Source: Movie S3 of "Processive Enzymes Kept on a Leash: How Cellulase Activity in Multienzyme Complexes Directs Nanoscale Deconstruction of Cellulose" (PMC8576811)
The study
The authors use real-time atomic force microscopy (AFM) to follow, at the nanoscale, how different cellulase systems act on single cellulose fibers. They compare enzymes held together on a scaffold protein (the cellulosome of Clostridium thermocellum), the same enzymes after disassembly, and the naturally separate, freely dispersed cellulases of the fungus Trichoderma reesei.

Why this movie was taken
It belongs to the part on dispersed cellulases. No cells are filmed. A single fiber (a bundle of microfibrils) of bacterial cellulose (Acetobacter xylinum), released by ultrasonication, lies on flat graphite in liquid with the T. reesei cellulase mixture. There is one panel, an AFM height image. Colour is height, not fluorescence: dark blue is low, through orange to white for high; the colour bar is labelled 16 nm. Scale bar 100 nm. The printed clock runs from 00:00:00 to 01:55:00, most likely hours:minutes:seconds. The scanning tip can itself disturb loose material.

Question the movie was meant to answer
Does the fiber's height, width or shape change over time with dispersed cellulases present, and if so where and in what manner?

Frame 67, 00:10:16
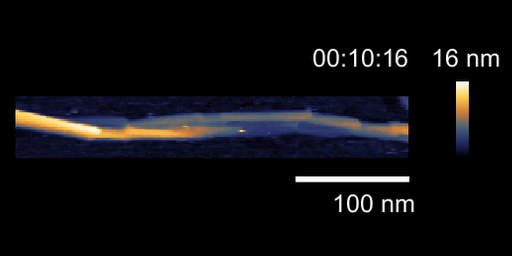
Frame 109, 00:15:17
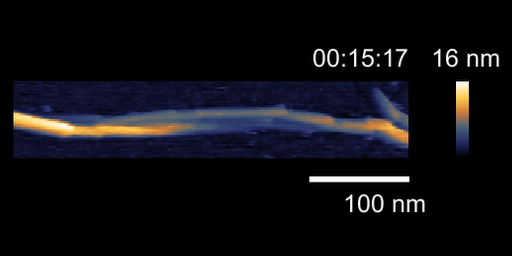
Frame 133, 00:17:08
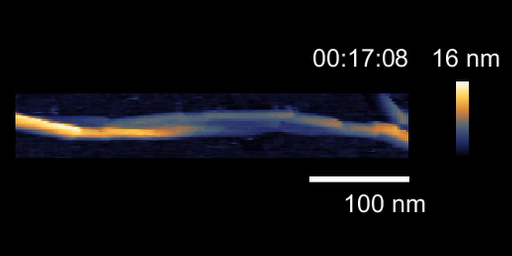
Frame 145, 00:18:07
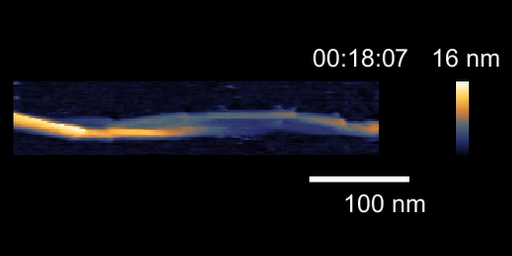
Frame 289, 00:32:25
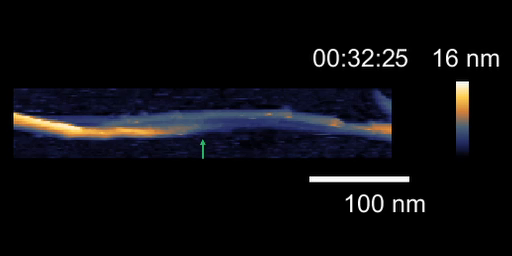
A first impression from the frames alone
The blunt end exposed after an hour lies at a layer edge already visible at 10 to 15 minutes. Seen: from 00:10:16 the tallest layer ends abruptly at the bend. On the contact sheets I estimate this edge at about 215 nm from the outer step at 00:15:17, and the blunt stack end at about 208 nm after 01:08. The crest retreat of 01:04 to 01:08 therefore seems to stop at an old boundary, not at a random place. Inference: the original stacking (a microfibril end, twist node or packing change) set where digestion stopped. The notes credit the bend but do not link it to the early layer edge.

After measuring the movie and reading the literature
Cellulose stump ends where an early edge lay
On one cellulose fiber being digested, the blunt end exposed after about 68 minutes lies within about 3-7 nm of a step already present in the first images, but that step flattened out in between, the spot is also the fiber's bend, and a chance stop would match about one time in five, so one movie cannot say what set the stopping place.

The tests that could settle this claim either cannot be run here or went against it. There is one fiber and one match; three other movies gave no clean test. The early edge does not survive until the stump appears. A chance stop would match about one time in five.

A bundle of cellulose strands lies bent on graphite while fungal cellulases digest it. The first reader noticed that the blunt stump left after an hour ends where a tall layer ended early on, and proposed that the original stacking set where digestion stopped.

The positional match is real. With scans registered on the distal fiber, the early edge sits at 136 nm (133-139, 40 scans) and the stump end at 143 nm (141-145, 18 scans). From an independent landmark, the knee of the upper strand, they are 213 and 210 nm away. Registration is good to 6-9 nm.

Three details change. The edge is present from the first scan. The printed scale bar is wrong in frames 37-103, because magnification changes at frame 37 and the bar only at 109. And the step, 3.4-3.9 nm for the first half hour, shrinks to zero around 58-63 minutes as material left of the bend thins, then reappears at 4-5 nm by 68 minutes. The stump is a new boundary at an old place, not the old layer end uncovered.

That boundary arises when about 5 nm of height over 142-175 nm is lost within a few scans, nearly at once but slightly earlier at the outer end, with a notch at the bend before removal is complete. The front's earlier pause, at 175 nm, matches no early step, so one of two pauses fits.

Why there? The bend stays at 135-149 nm, so edge and bend cannot be separated. I slightly favour a discontinuity at the bend (about 45%) over coincidence (about 40%): the lost piece is 33 nm long, the paper's median length of action is 34 nm, and later work gives 40 +/- 28 nm. No cause has been tested.

Fig. 3A shows both the early edge and the final end at the bend but does not remark on it; Fig. 6 and Fig. S14 use fixed cross-sections elsewhere. Nearest opened work, PMC9442579, has defects as starting sites for steps of this size. What is left is a single coincidence.

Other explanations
(1) Coincidence with an ordinary run length (about 40%, inference). The last loss spans 175 to 142 = 33 nm; the source paper's median length of action is 34 nm, a later paper gives 40 +/- 28 nm. For: length and height typical; P about 0.2 of landing here by chance. Against: the end falls on the bend and then holds.
(2) The early layer's own end was the barrier, as the reader implies (about 10%). For: position. Against: step falls to zero in between and the left plateau loses about 2 nm.
(3) Tip or mechanical removal of a loosened strand at the bend (about 5%). For: near-simultaneous loss over 30 nm, streaky scans. Against: weakly inward order; SI Fig. S11 reports two fibers unchanged over 60-90 min of scanning without enzyme (caption read).
(4) Registration or scale-bar artefact as source of the match: rejected; the independent knee landmark agrees and the bar error affects only frames 37-103.

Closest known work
Nearest opened: PMC9442579 (passages): T. reesei cellulase clusters remove whole fibrils about 3.5 nm high in 40 +/- 28 nm steps, starting at defects and fibril ends and ending at cluster disengagement; kinks are listed as defects. Same: size, height and abruptness of the last loss. Differs: defects are starting sites, not stops.
PMC8576811 (source, opened): same fiber, Fig. 3A, and about 34 nm events; passages read do not test stop positions.
PMC13010264 (opened in passages): softer twists, ends and bends; cellulases peel and shorten crystalline nanodomains. No link of final ends to initial edges in the passages read.
PMC5815216, PMC4828794, PMC8390518, PMC5638905: search listing only, not opened.
Left as new: one positional coincidence between an initial step and a later stump end on one fiber.

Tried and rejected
Chained registration lost lock at field jumps (r down to -0.16); replaced by fixed references. Scans after about frame 811 were not used: r falls to 0.73-0.83, and the apparent shift of the end to about 155 nm is either registration error or real movement against a fixed stop; unresolved. A threshold front (>9.8 nm) suggests a smooth retreat and was replaced by per-position half-loss times. The earlier loss (frames 283-370) runs OUTWARD by the same fit (x=170 at frame 283, 218 at frame 370), against the leftward arrow in Fig. 3A; overlapping strands make this ambiguous. The si_005 edge match was inconclusive. The chance tests gave P = 0.13-0.21 at 7 nm and 0.06-0.09 at 3 nm: not strong support.

